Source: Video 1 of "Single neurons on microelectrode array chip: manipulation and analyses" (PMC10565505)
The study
The authors build a transparent indium tin oxide chip with 8 × 8 independently controlled microelectrodes under a microfluidic channel. A high-frequency voltage (2 MHz sine wave in the described protocol) between an electrode and a larger conductive plate above makes a non-uniform field, intended to pull cells towards the electrode (positive dielectrophoresis). They use the chip to handle single cells and record from neurons.

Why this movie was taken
It is part of the tests of cell handling. The view appears to be ordinary transmitted light, with no evident fluorescent marker, and covers a 4 × 4 part of the array; the small regular rings are presumably the microwells over the electrodes. Cells are suspended in sucrose buffer. The channels are cross-shaped, so flow can be applied along either axis, and each electrode can be switched separately. The cell is probably a 293T cell, but the caption does not say. Switching times, frame interval and scale are not given.

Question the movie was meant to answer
How does a single cell behave on the array, in position and appearance, as electrode voltages and flow are changed?

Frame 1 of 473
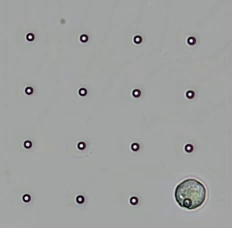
A single cell, probably a 293T, sits in sucrose buffer over an array of microelectrodes. Its lipid membrane insulates a salty, conductive cytoplasm. At megahertz frequencies the membrane no longer screens the interior well, so the field reaches the cytoplasm, which polarises more strongly than the ion-poor sucrose. The cell should then be drawn to where the field is steepest and strongest, near an energised electrode, while flow drags it along the channel. This response depends on a living barrier: a cell with a leaky membrane loses ions and, in other dielectrophoresis work, is pulled less strongly. Sucrose also supplies the osmotic support that salt normally would. The movie asks whether switching electrodes and flow can move and hold one cell, and whether its appearance changes.

For now the cell lies over the corner electrode, with its centre offset from the microwell, whose ring shows through near the cell's margin. The cell is round, as expected when cortical tension acts without spreading adhesions, and its sharp, refractile edge and granular cytoplasm suggest an intact membrane, with no obvious blebs. Its position fits trapping, but one frame cannot separate this from settling or weak sticking. The other fifteen sites are empty.

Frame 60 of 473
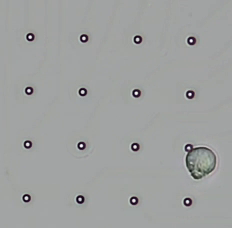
The cell has come free of the corner electrode and is now carried by the flow. It stayed put until about frame 30, although drifting particles showed that the buffer was already moving, so something held it against drag. That hold was probably dielectrophoresis, ended by switching the electrode off, though a weak adhesion giving way would look similar. Once free, the cell travels steadily toward the next electrode in the column, in a similar direction to a suspended particle but at only about 60% of its pace, as expected for a large cell near the floor, where flow is slower and contact adds friction. It now grazes that microwell but is centred to one side, with no sign of acceleration toward it, so drag explains the trip better than a new pull.

The cell leaves with a blunt, granular bulge on its trailing side, where it had overlapped the microwell. The field or the well may have drawn out membrane and cytoplasm there. The bulge does not shrink once the cell is clear; if anything it stands out slightly more by frame 60, so elastic recoil of the cortex is not yet seen. A growing bleb, or a slow turn bringing the bulge into profile, would fit. The earlier impression of a smooth, bleb-free margin may be wrong, since the ring could have hidden this bulge.

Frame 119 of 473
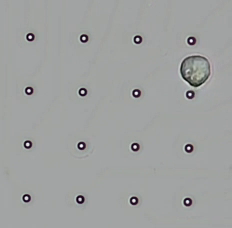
The cell is being handed along the column by flow and dielectrophoresis together, which revises my last note: drag alone no longer explains the trip. Between electrodes the cell moves at a steady pace and slants slightly off the column. As it nears each of the next two electrodes, it swings sideways over the microwell and speeds up to more than twice its drifting pace, most clearly at the second. That fits a polarisable cell pulled up the field gradient. It then moves on at about its drifting pace, so probably each electrode is switched off as the cell arrives, although a pull too weak to hold it against drag could look similar. It now approaches the last electrode in the column.

The trailing bulge slowly swings by roughly 30 degrees around the cell, so the cell turns as it travels. The bulge remains a distinct knob until about frame 104, slightly more prominent than before, and then, as the cell crosses the second microwell, it falls to about half that height and becomes a smooth taper. Granules in the body rearrange over the same frames, so a further turn probably hides part of the bulge; retraction of a bleb is also possible. The sharp edge suggests the membrane remains intact.

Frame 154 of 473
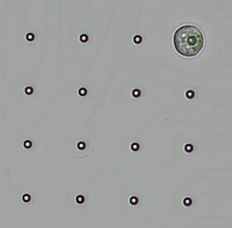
Dielectrophoresis now appears to capture the cell at the last electrode and hold it against the flow. The cell drifts at its earlier pace until about frame 131, when its edge overlaps the microwell. By frame 137 it has swung sideways and sped up onto the site, and it then settles, barely moving through frame 154. A small particle elsewhere keeps drifting the same way, so stopped flow is unlikely to explain the arrest. The sideways jump favours a field-gradient pull over adhesion alone, although weak sticking could help hold it afterwards. Probably this electrode stays on, unlike those the cell passed.

The tapered trailing side persists during the drift, then is lost on capture as the outline rounds and granules and halo look sharper. Such an abrupt change suggests that the cell turned, perhaps pointing its taper toward the electrode, or was drawn down in focus; slow cortical recoil explains it less well. The crisp margin shows no obvious rupture.

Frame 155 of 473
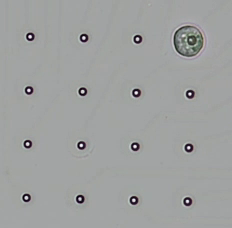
The cell stays trapped at the last electrode, with no clear change in position, outline or granules over this single frame step. A small particle in the open channel meanwhile moves on by about a twentieth of a cell diameter in the direction the cell had been travelling, more slowly than a few frames earlier, so the buffer is probably still flowing but slackening. The cell's own shift is smaller and, if real, slightly upstream; that is too little to call movement. Holding still against flow fits continued dielectrophoresis, with weak sticking still possible.

The cell's centre remains slightly to one side of the microwell, which shows through its cytoplasm. This may be a balance between field pull, drag and contact with the floor, or reflect an uneven cell shape. The round, crisp margin shows no new bulge or leakage, but one frame step is too short to judge slow swelling or membrane damage.

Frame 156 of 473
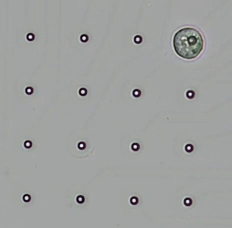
The cell shifts within its hold at the last electrode as the buffer changes direction. In this single step its centre moves by roughly 6% of its diameter toward the electrode it had just passed, well beyond the slight wobble of the wells, while the microwell still shows through its cytoplasm. A suspended particle that had been moving the other way now also moves partly in this direction, with an added sideways component, so the flow has probably been reversed or redirected.

A cell held by dielectrophoresis would behave like this: the trap yields a little, so when drag reverses the cell settles at a new balance point on the other side. Weakening or switching off of the electrode is not excluded, and a single step cannot tell a shift within the trap from the start of release. The step is about as large as the cell's earlier drift per frame, which argues against firm adhesion.

The outline stays round and crisp, and the granules shift with the cell, so it shows no obvious roll, membrane tether or rupture.

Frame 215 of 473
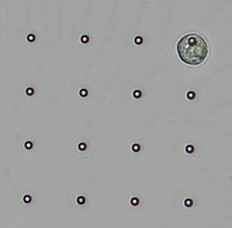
The cell is still held at the last electrode while the redirected buffer flows past. A suspended particle crosses nearly three cell diameters diagonally over this interval, while the cell gives about a fifth of a diameter, broadly downstream. Dielectrophoresis probably still opposes the drag, although local adhesion could contribute again.

The cell yields in steps. It barely moves until about frame 185, slips by frame 195, pauses, then slips again by frame 215, leaving the microwell near its upstream side. The particle appears to slow late on, so stronger flow is not an obvious cause. A weaker trap voltage or a shifting floor contact is possible.

Granules change their arrangement at the first slip, which suggests the cell partly rolled as drag turned it about its held side. The margin becomes slightly angular but stays sharp, with no clear swelling or rupture.

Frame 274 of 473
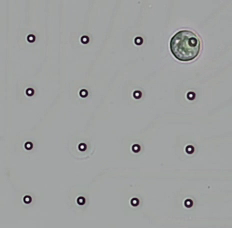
The cell remains trapped at the last electrode but swings around it as the buffer changes direction. Until about frame 254 it barely moves, and a nearby particle slows as its drift along the column dies away. From about frame 260 the particle accelerates along the row, and the cell follows the same direction. Flow has therefore probably been switched to the other channel axis.

The swing includes an abrupt hop: around frames 267-269 the cell moves about a tenth of its diameter along the column, back toward the line of the electrode, and then keeps sliding along the row. The particle shows no matching surge, so the hop looks like the field pulling the cell inward once a floor contact gave way or the old drag had gone. By frame 274 the centre is again about a quarter of a diameter from the microwell, now on its new downstream side. This looks like drag turning a cell held near the electrode, where dielectrophoresis supplies the restoring pull; a local adhesion acting as a pivot explains the inward hop less well. The progressive trap weakening I suggested earlier is also less likely.

Granules rearrange during the swing, so the cell probably rolls as well. Its slightly angular margin becomes round and stays crisp, consistent with an elastic cortex and an intact membrane, with no visible swelling.

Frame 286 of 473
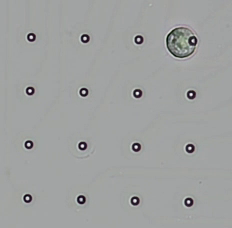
The cell slides farther out along the row but remains held at the last electrode. Its centre moves from a little over a quarter to nearly two-fifths of a diameter from the microwell, which now sits at the cell's margin. So the preserved offset I used against trap weakening no longer holds.

The slide runs steadily until about frame 282, then the cell nearly stops. A distant particle does almost the reverse: it barely moves until about frame 278, then picks up speed along the row with some drift along the column. A simple rise in drag therefore does not explain the timing, unless flow differs between the two places or depths. A weakened field or a slipping floor contact could have let the cell out. Its later arrest while the particle speeds up fits continued dielectrophoresis at the cell's edge, or local adhesion there.

Granules rearrange during the slide, suggesting partial rolling. Diameter is unchanged and the margin stays sharp, with no obvious swelling or rupture.

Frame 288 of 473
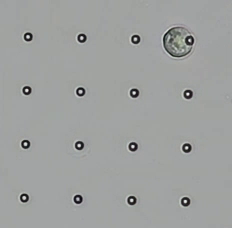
The cell keeps its hold on the last electrode; it has not slipped farther or been drawn back. The cell and the whole array shift together by about a tenth of a cell diameter, but the microwell stays at the same place under the cell's margin. This is a movement of the view, not a response of the cell. A particle seen in the previous frames can no longer be made out, but fine detail fades over the whole view in this step, so its loss says nothing about the flow.

The granules keep nearly the same arrangement, so the cell has not visibly rolled, and its round outline and diameter are unchanged, with no sign of swelling or rupture. Without a trustworthy flow marker here, drag cannot be judged; dielectrophoresis or local adhesion at the cell's edge could still be holding the cell.

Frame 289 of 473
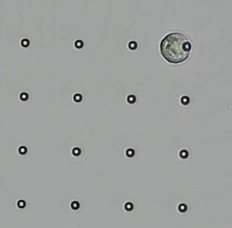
The cell stays held at the last electrode, and nothing about its grip or its body visibly changes in this step. The view shifts again, by about a fifth of a cell diameter, and the cell moves with the array almost exactly, so the microwell still lies under the same part of its margin. The cell is therefore coupled to the chip well enough not to lag during this shift, by dielectrophoresis, local adhesion or both; the surrounding buffer moving along with the chip would also help keep it in place.

A bright speck beyond the array, at the edge of the view, also keeps its place relative to the wells, so it probably rests on the chip and does not report flow. With no drifting particle to follow, this step cannot show whether drag is maintaining the cell's offset.

The granules keep their arrangement and the margin stays sharp, with no visible rolling, swelling or rupture.

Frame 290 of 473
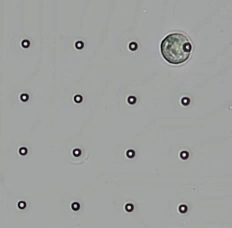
The cell stays parked at the last electrode with no visible change in its hold. The view shifts once more, by only a few percent of a cell diameter, and the cell moves with the array, leaving the microwell under the same part of its margin.

The speck beyond the array again moves with the wells. The small dark particle that had faded from view is visible again, almost exactly where it lay relative to the wells before the view moved, so little fluid has passed it and the movie shows no sign of a long gap. The buffer there is nearly still for now. If drag on the cell is equally low, its failure to re-centre would suggest that dielectrophoresis is off, too weak to overcome floor contact, or balanced at the cell's edge; local adhesion would also fit.

The granules keep their pattern and the margin stays round and sharp, so the cell shows no rolling, swelling or rupture.

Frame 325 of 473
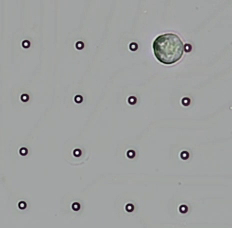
The cell is creeping out of its hold at the last electrode, carried along the row toward the neighbouring site. Its centre moves from just under two-fifths to about three-fifths of a diameter from the microwell, so its margin now only meets the rim. It slips early, slows to less than half that pace around frames 302-312, then picks up again, most clearly after frame 319, when a drifting particle also speeds up along the row.

Drag therefore probably drives the later part of the exit. The first slip is less clear, because it begins while that particle barely moves; fading restraint could have started it. Two particles also drift partly along the column, but the cell hardly follows and travels more slowly than either. Residual dielectrophoresis, floor friction or slower flow near the floor could explain this lag. Firm adhesion is less likely, though a yielding attachment remains possible.

Granules shift modestly, perhaps by partial rolling. The leading margin becomes slightly angular but stays sharp, without clear swelling, a visible tether or rupture.

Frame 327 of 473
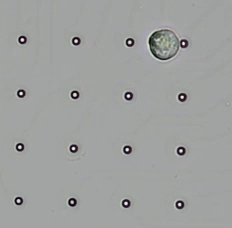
The cell is barely farther out of its hold at the last electrode. Most of its apparent movement is the whole view shifting, with the wells moving almost equally. Relative to its microwell, the cell creeps only about 2–3% of its diameter along the row. That is close to measurement error, though it continues the earlier exit, and the margin still just meets the rim.

A small particle near the opposite side of the array moves about a tenth of a cell diameter, almost entirely along the column, and the cell does not follow. Simple row-directed drag, which I favoured last time, is therefore less secure. Flow may differ between the two places or depths, while floor friction or residual dielectrophoresis may restrain the cell. A weak pull from the neighbouring electrode is possible, but nothing yet shows acceleration toward it.

The granules keep their pattern, so the cell has not visibly rolled. Its slightly angular leading margin persists and stays sharp, with no sign of swelling, tethering or rupture.

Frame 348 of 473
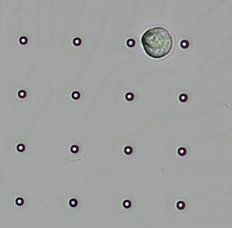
The cell has now left the last electrode and, carried by flow, sits about midway to its neighbour in the row. Its margin separates from the microwell rim between about frames 334 and 341, with no visible tether, and its centre reaches about nine-tenths of a diameter from the well.

It moves somewhat faster after frame 337, while the particle near the opposite side of the array does not speed up. Falling restraint therefore explains the change better than rising drag: residual dielectrophoresis weakens steeply with distance, though a yielding floor contact would look similar. The cell also begins drifting along the column, as the particles do, and crosses the row line rather than aiming at the neighbouring well. That supports drag and weakens my suggestion of a neighbour's pull. It still covers only about half the faster particle's distance, perhaps from slower flow or friction near the floor.

Granules shift slightly, suggesting a small turn. The leading margin keeps a blunt corner, without clear swelling or rupture.

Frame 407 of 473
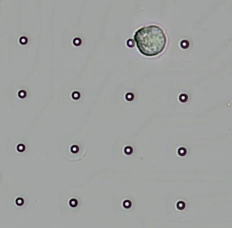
The cell loses momentum in the slackening buffer as it reaches the neighbouring electrode, and shows no sign of capture. Its centre closes from about nine-tenths to two-thirds of a diameter from that microwell, until its margin meets the rim. Nearly half of this approach comes before frame 358; then the cell only creeps. A suspended particle across the array also covers most of its path early and then slows sharply, so falling drag explains the slowdown better than new adhesion.

Where the cell earlier sped up and swung over electrodes in the column, here it keeps drifting slightly off the row line. This electrode is therefore probably off or too weak to overcome floor friction. The cell still covers only about a third of the particle's distance, so friction or slower flow near the floor remains likely.

The blunt corner on its leading side becomes a clearer shoulder with a shallow dent beside it. Partial rolling may bring a bulge into profile, though a small bleb or cortical deformation is possible. The diameter and sharp margin show no obvious swelling or rupture.

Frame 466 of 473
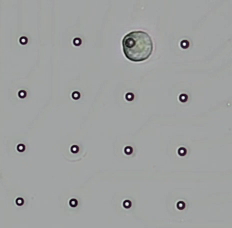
Dielectrophoresis now appears to capture the cell at the neighbouring electrode. Until about frame 456 the cell only creeps along the row, by roughly 5% of its diameter. By frame 466 its centre has jumped from about three-fifths to just under a quarter of a diameter from the microwell, which now shows through the cytoplasm. The jump builds up over several frames to about 5-6% of a diameter per frame, and it also carries the cell along the column, across the line of the row. A suspended particle across the array is nearly still throughout the jump, so drag explains it poorly; this electrode was probably off, as I suggested, and has just been switched on. Release of a stuck cell would not readily explain the direction. Whether the trap holds remains to be seen.

The shoulder and dent largely disappear as the cell rounds up and its granules and halo soften. As at the earlier capture, the cell probably turned or was drawn down, though cortical rounding could contribute. Diameter is nearly unchanged and the margin stays continuous, with no obvious swelling or rupture.

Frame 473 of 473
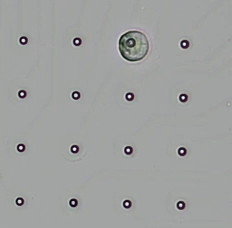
The cell settles deeper into the trap at the neighbouring electrode. Its centre closes from about a quarter to about a seventh of a diameter from the microwell, moving mostly along the row. The approach slows from roughly 3% of a diameter in the first step to about 1% per frame at the end. At this scale inertia is negligible, so slowing means less net force: the sideways dielectrophoretic pull should weaken as a cell centres, while floor friction remains. The remaining offset may reflect that balance or an uneven cell.

Visible specks stay fixed to the wells, so they may simply rest on the chip. The movie therefore ends with capture supported, but not a hold against flow.

The last angular shoulder rounds off while granules rearrange and the margin and halo sharpen, much as after the first capture. Rolling or a change in height probably contributes, along with cortical tension. Diameter is essentially unchanged and the margin continuous, so handling has caused no obvious swelling or rupture, although transmitted light cannot prove viability.

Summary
A cell's thin membrane insulates a conductive, ion-rich cytoplasm. At megahertz frequencies the field penetrates the membrane, so the interior should polarise more than the sucrose around it, drawing the cell toward an energised electrode while flow drags it away. Here the round cell, probably a 293T, stays at the corner electrode until about frame 30, then drifts up the column, swinging toward two electrodes by frame 119 without stopping. Between about frames 131 and 141 it jumps onto the last electrode and stays while a particle keeps drifting. When the flow reverses at about frame 156 the cell shifts slightly but stays held. As flow turns along the row (about 254–274), the cell swings around the microwell, with an abrupt inward hop near 267–269. It slips outward by 282, and its margin leaves the rim around 334–341. It drifts to the neighbouring electrode, slowing as the buffer slows, then jumps toward that microwell between 456 and 466 and settles by 473. Granules rearrange repeatedly, suggesting rolling, while diameter and margin show no obvious swelling or rupture.

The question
The movie answers partly. For position, the cell alternates between being held, drifting with flow and jumping toward a microwell. The best evidence for dielectrophoresis is the sideways jump at frames 131–137, the hold against moving particles before and after the flow reverses (through about 200), and the jump at 456–466 while the buffer is nearly still. The redirected flow and swing at 254–274 show drag acting on a held cell. Voltages are never shown, so switching is inferred, and adhesion or floor friction may contribute, especially during the slow release (286–348). The final capture is not tested against clear flow. In the paper's other movie two further cells also step from electrode to electrode, and their interiors also look darker and sharper while held, so that change probably reflects capture (height or orientation) rather than damage to this cell. For appearance, the cell changes outline and granule pattern but stays intact-looking; viability is untested. The view shifts around 288 and 327, but a particle keeps its place relative to the wells across the first shift, so there is no sign of a cut there.

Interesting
First, the cell leaves the corner with a bulge on the side that overlapped the microwell (frame 60). The bulge does not recoil: it stays slightly more prominent until about frame 104, falls to about half while crossing the second electrode, and disappears from view at capture. The field or well may have deformed membrane and cortex, or a bleb may have formed; turning of the cell, whose bulge swings by roughly 30 degrees, probably hides or reveals it. My confidence in deformation is low. Side-view imaging with membrane and actin labels, with voltage on and off, would separate these.

Second, the cell rests off-centre even when captured (155, 473), and its granules are unevenly distributed. An eccentric nucleus or uneven cytoplasm could bias polarisation, though residual drag or friction could too. Confidence is low; a nuclear dye and repeated captures in still buffer would test it.

Third, the cell slips in steps while held and lags particles during the slow release (185–348). Transient floor contacts seem plausible, with low to moderate confidence; weak field and slower near-floor flow are alternatives. The lag depends on the particle: the freed cell makes about 60% of one particle's pace early on but slightly outruns another around frames 77–107, so depth probably matters. Compare coated and passivated floors at known voltage, with beads tracked at cell height.

